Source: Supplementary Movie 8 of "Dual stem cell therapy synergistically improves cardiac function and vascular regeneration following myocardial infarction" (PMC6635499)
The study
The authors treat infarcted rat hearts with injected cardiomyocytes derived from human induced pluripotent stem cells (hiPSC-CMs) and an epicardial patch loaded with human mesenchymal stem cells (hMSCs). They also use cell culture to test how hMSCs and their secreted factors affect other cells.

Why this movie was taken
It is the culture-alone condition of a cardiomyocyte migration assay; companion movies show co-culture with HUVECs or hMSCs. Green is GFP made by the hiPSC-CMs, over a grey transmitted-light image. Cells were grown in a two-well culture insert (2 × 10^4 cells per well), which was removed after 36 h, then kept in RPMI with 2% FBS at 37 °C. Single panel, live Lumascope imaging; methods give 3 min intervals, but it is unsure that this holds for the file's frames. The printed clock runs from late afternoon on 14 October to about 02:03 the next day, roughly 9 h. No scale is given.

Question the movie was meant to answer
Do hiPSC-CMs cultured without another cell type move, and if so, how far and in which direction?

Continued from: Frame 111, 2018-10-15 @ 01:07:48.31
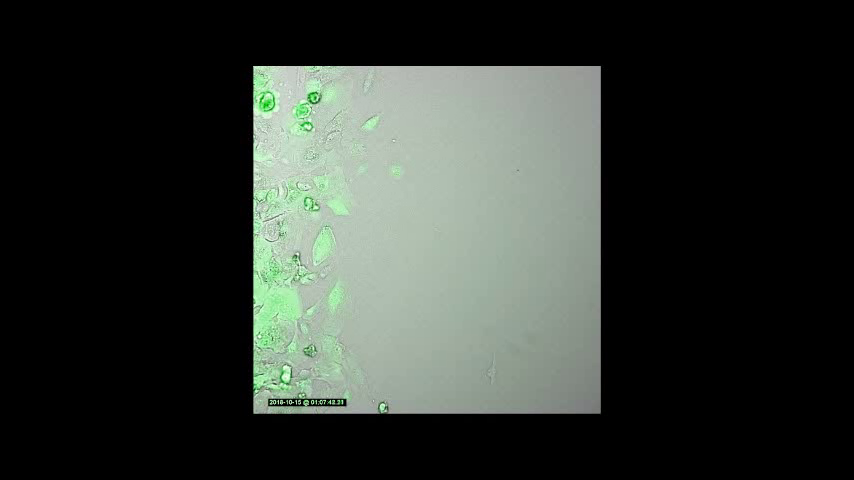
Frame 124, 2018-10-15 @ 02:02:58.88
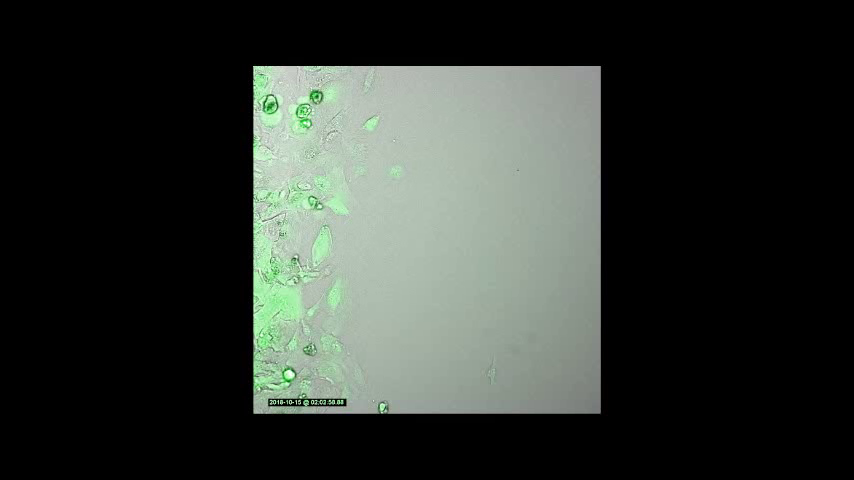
Another collapsed cardiomyocyte reaches the ballooning stage while a neighbour's blister empties, and the population ends the roughly nine-hour recording without directed advance. The deepest cell of the dying cluster, ringed by small blebs at 01:07, has by 01:27 a single large, pale blister. The blister gains GFP while the core dims, so cytoplasm is probably flowing into it and its membrane still holds protein. The blister on the dying cell at the gap-facing end of the cluster does the opposite: it fades from about 01:17, its outline is gone by 01:27, and its GFP falls to near background by the end. Membrane rupture and leakage would explain this, the step expected after ballooning.

Near the lower margin, a lobed, rounded cell pulls its lobe in by 01:27, pushes one out again around 01:42 and 01:57, and is smooth in between. A cortex that still contracts and yields would do this, so this rounded cell may still be alive, though it does not respread.

The oval edge cell narrows slightly, and the spindle in the gap stays put. Cultured alone, these cells remodel and contract but show little net migration. Widespread deterioration, perhaps from culture or imaging stress, means this may underestimate healthy cells' motility.

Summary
Human iPSC-derived cardiomyocytes grip the substrate and, where crowded, one another. Contractile tension must be balanced by adhesion, and crawling would need actin-driven protrusion to gain traction. At 16:50, broad GFP-positive cells abut behind a ragged margin, with a few isolated cells ahead. Through 17:50, shared borders and the margin hold, although small cells round up and one shifts along the culture by about a cell diameter. From 17:50 to 21:26, spread cells collapse singly, each within about ten minutes, into compact, GFP-bright bodies, and some then bleb or balloon. Ahead of the culture, a wedge-shaped cell stretches rearward into a spindle and later shortens again, its gap-facing tip in place. Between 23:17 and 00:42, two neighbouring broad myocytes deep in the culture collapse in turn. An isolated slender cell also collapses, between 00:22 and 00:27. In the last hour one blister fills with GFP while another fades and disappears. By 02:02, several rounded, probably dying cells remain, vacated substrate is not refilled by rapid crawling, and the gap is still largely empty.

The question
Partly answered. In this field, cultured alone, the cardiomyocytes show little sustained migration and no consistent direction. From 17:50 to 02:02 the average GFP edge moves by less than 1% of the field width, if anything backward, and the spindle in the gap shifts only slightly; the same measure picks up a clear advance in the companion hMSC movie, so it would have registered one here. Thin, faint cells at the lower margin, clear from 19:05, do not advance either. Cells do move locally: they narrow, stretch, contract and shift by up to about two body widths, mostly along or away from the margin. The two fastest late shifts are rounded cells carried by a contracting neighbour, not crawling. Distances in micrometres cannot be given without a scale. Probable cell death may lower motility, and this movie cannot show what co-culture changes.

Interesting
Collapse precedes blebbing, sometimes by more than an hour, and several cells then balloon (about 19:26 to 01:27); at least one blister later loses its GFP (01:17 to 02:02). Contraction and adhesion loss may come before membrane failure, with rupture last. The order is moderately certain, the death type is not; in macrophages, apoptosis that begins with blebbing can end in ballooning and lysis (PMC5216131). Annexin V, a caspase reporter and propidium iodide, with blebbistatin or a caspase inhibitor, would test it; lower light exposure would test phototoxicity.

Two adjoining broad myocytes collapse within roughly an hour (starting about 23:22 and 00:07). Lost junctional pull, a shared signal or coincidence could explain this; confidence is low, since an isolated cell also collapses. Laser-ablating one cell while imaging calcium and traction, with N-cadherin or gap junctions blocked, would separate these.

The oval edge cells reshape in place, long axes mainly along the margin: one loses about half its width at nearly unchanged length, the other mainly shortens (18:05 to 02:02). Internal tension may set their shape more than the open space does. The reshaping is fairly certain, the cause is a guess. Live actin and sarcomere reporters with traction microscopy would test it.

